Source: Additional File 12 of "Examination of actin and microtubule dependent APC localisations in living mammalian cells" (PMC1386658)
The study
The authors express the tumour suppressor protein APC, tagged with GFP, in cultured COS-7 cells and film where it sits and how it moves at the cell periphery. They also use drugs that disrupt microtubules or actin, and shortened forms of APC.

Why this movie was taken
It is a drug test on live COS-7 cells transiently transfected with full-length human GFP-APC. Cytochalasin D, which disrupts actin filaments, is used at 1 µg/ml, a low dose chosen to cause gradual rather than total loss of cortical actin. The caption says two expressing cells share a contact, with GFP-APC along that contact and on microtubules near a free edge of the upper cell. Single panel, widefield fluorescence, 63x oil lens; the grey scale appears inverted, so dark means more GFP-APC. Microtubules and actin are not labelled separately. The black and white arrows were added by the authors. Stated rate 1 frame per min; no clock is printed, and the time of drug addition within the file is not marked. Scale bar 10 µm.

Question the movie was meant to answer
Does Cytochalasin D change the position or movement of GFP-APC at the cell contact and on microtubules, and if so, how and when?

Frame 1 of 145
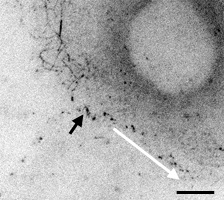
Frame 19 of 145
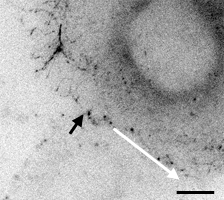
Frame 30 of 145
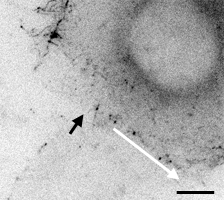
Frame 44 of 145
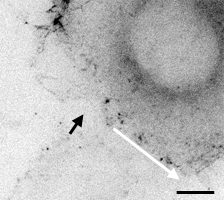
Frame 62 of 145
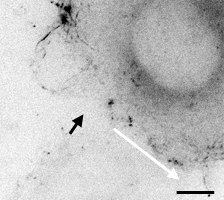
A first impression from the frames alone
Loose APC-decorated microtubules collapse into a compact aster-like focus, beginning near a tightly curled filament. Frames: a loose looping network at frames 1-5 shows a small hooked or ring-like filament about 1 µm across at frame 9, close to where a dense node is present by frame 13. The node then gains radiating arms and moves away from the contact. It lasts to frame 145 while its arms come and go. Knowledge: APC can bundle microtubules when overexpressed, and cytochalasin can collapse actin into foci. Inference: the focus may be a non-centrosomal pole of APC-bundled microtubules, or microtubules dragged into an actin focus. The ring could be a buckled microtubule that seeds it, though it is one frame and could be filaments crossing.

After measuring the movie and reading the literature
Loose APC filaments gather into a moving star
In the one cell filmed, during treatment with an actin-disrupting drug, loose filaments carrying the APC protein drew together over about eight frames into a dense star-shaped spot that moved about 9 µm and merged with a second spot; contracting actin may have pulled it, but neither actin nor microtubules was labelled and the drug was not shown to be the cause.

The gathering is real, but it is one focus in one cell, and its cause is untested: actin and tubulin are unlabelled, drug addition is unmarked and there is no vehicle control.

At the free corner of the upper cell, short filament pieces converge below a straight rod already present at frame 1. Signal at the site rises from 16 at frame 5 to 65 at frame 13. The corner total is roughly flat over frames 1-25 while the densest 2.5 µm window goes from 0.07 to 0.18 of it, so material is gathered. The largest frame difference in the file falls between frames 5 and 6, just beforehand; I cannot explain it, though contact puncta do not shift.

The ring at frame 9 is a genuine arch, but its template score is equalled elsewhere, and curled filaments are plain in other movies. It is not evidence of a seed.

The focus travels 8.8 µm in frames 13-40, then fuses with a second focus by about frame 76. The one contact punctum tracked moves only after frame 25, so the focus came first.

The clock is in conflict. Fig. 8E-H matches frames 1, 37, 79 and 121, giving 10 s per frame, and Methods give 3-10 s. The caption's 1 min, with the text's first response near 10 min, fits the other reading. I favour 10 s.

My leading explanation, at about 50%, is contracting edge actin carrying APC-coated filaments. One marked pair of actin foci approaches in the GFP-actin movie, at about 1.1 µm/min, and the paper shows APC with actin in a fixed treated cell. Against it, the speeds differ on either clock, most actin foci exist from the start, and on the 10 s clock the focus may precede the reported drug response.

Ordinary vertex clustering is the main rival: both untreated movies opened have dense APC corners from frame 1. They show no comparable new gathering, but start compact, are short and were measured in smaller boxes, so drug dependence is undecided. A self-organised aster has one outward-moving segment in its favour and no nucleation.

The paper's Fig. 8F-H shows the focus without describing it, and the caption calls microtubule-bound APC apparently unaffected within edge retraction. What is left as new is a measured description of this one event. Imaging actin, tubulin and APC together, with vehicle and EB1, would decide.

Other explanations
1. Ordinary vertex clustering of APC-decorated microtubules, no drug needed (about 30%). For: 2 of 2 untreated movies have dense APC corners with curled filaments. Against: no new gathering there (window share S9 0.55 to 0.47; S1 top 0.35 to 0.41, right 0.32 to 0.37; here 0.07 to 0.18). That comparison is weak: control boxes are smaller, S1's scale was assumed, both start compact, and each lasts about 5 min. S1 shares do rise slightly.
2. Self-organised non-centrosomal aster (about 12%). For: radial arms; one APC-rich segment moves outward at frames 55-70, which would fit outward plus ends. Against: no nucleation seen, arms vanish while the body stays. Polarity, motors and tubulin untested.
3. GFP-APC aggregate (about 8%). For: late body is compact; in S10 a dense body outlasts most filaments in nocodazole. Against: it gathers from filaments and bears arms at frames 9-20.
4. Display or acquisition artefact: rejected for the gathering as a whole, since sharp filaments are followed over frames 9-20 and contact puncta stay put; the 5-6 jump remains unexplained.
5. Buckled ring as seed: not supported.

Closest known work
Nearest opened: PMC1386658 (source, passages): same cell; actin gathering at vertices in Cytochalasin D, APC following actin, focus visible in Fig. 8F-H. Left as new: only naming and measuring the gathering, travel, fusion and order in this one cell. PMC11617872 (passages opened): endogenous APC clusters at cell edges and follows growing and shrinking microtubule ends; no actin-drug focus in passages read. PMC4895226 (passages opened): GFP-APC peripheral clusters aligned with microtubules and EB1 in untreated fibroblasts; no actin drug in passages read. Abstract only, not opened: PMC4943857 (Shot/Patronin cortical foci organise non-centrosomal microtubules in fly oocytes), PMC10367440 (crosslinker condensates grow asters in vitro), PMC12516129 (acentrosomal asters in egg extract). PMC2174811, the classic APC-on-microtubules paper, was unavailable. None of ten title/abstract searches returned an APC focus formed in Cytochalasin D; weak evidence of absence.

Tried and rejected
A check peak-finding locked on the authors' arrow in frames 1-10; replaced by a check. A check returned nothing; rerun as a check. S11 automatic foci tracking gave rising separation, against the visible approach; replaced by reading arrowheads by eye, so that speed is rough. Two contact tracks in a check started wrongly; replaced by a check. Frame correlation (lag 1 0.77 here, 0.71 early S10 at 10 s, 0.84 S9 at 5 s, 0.85 S11 actin at 1 min) did not settle the clock. Ring template not distinctive. S10 window share showed no gathering (0.43 to 0.39). PMC2174800 and PMC2174811 unavailable. Withdrawn from my first version: S11 speed of 1.4 µm/min, the clock as settled, and 'no spliced frames'.

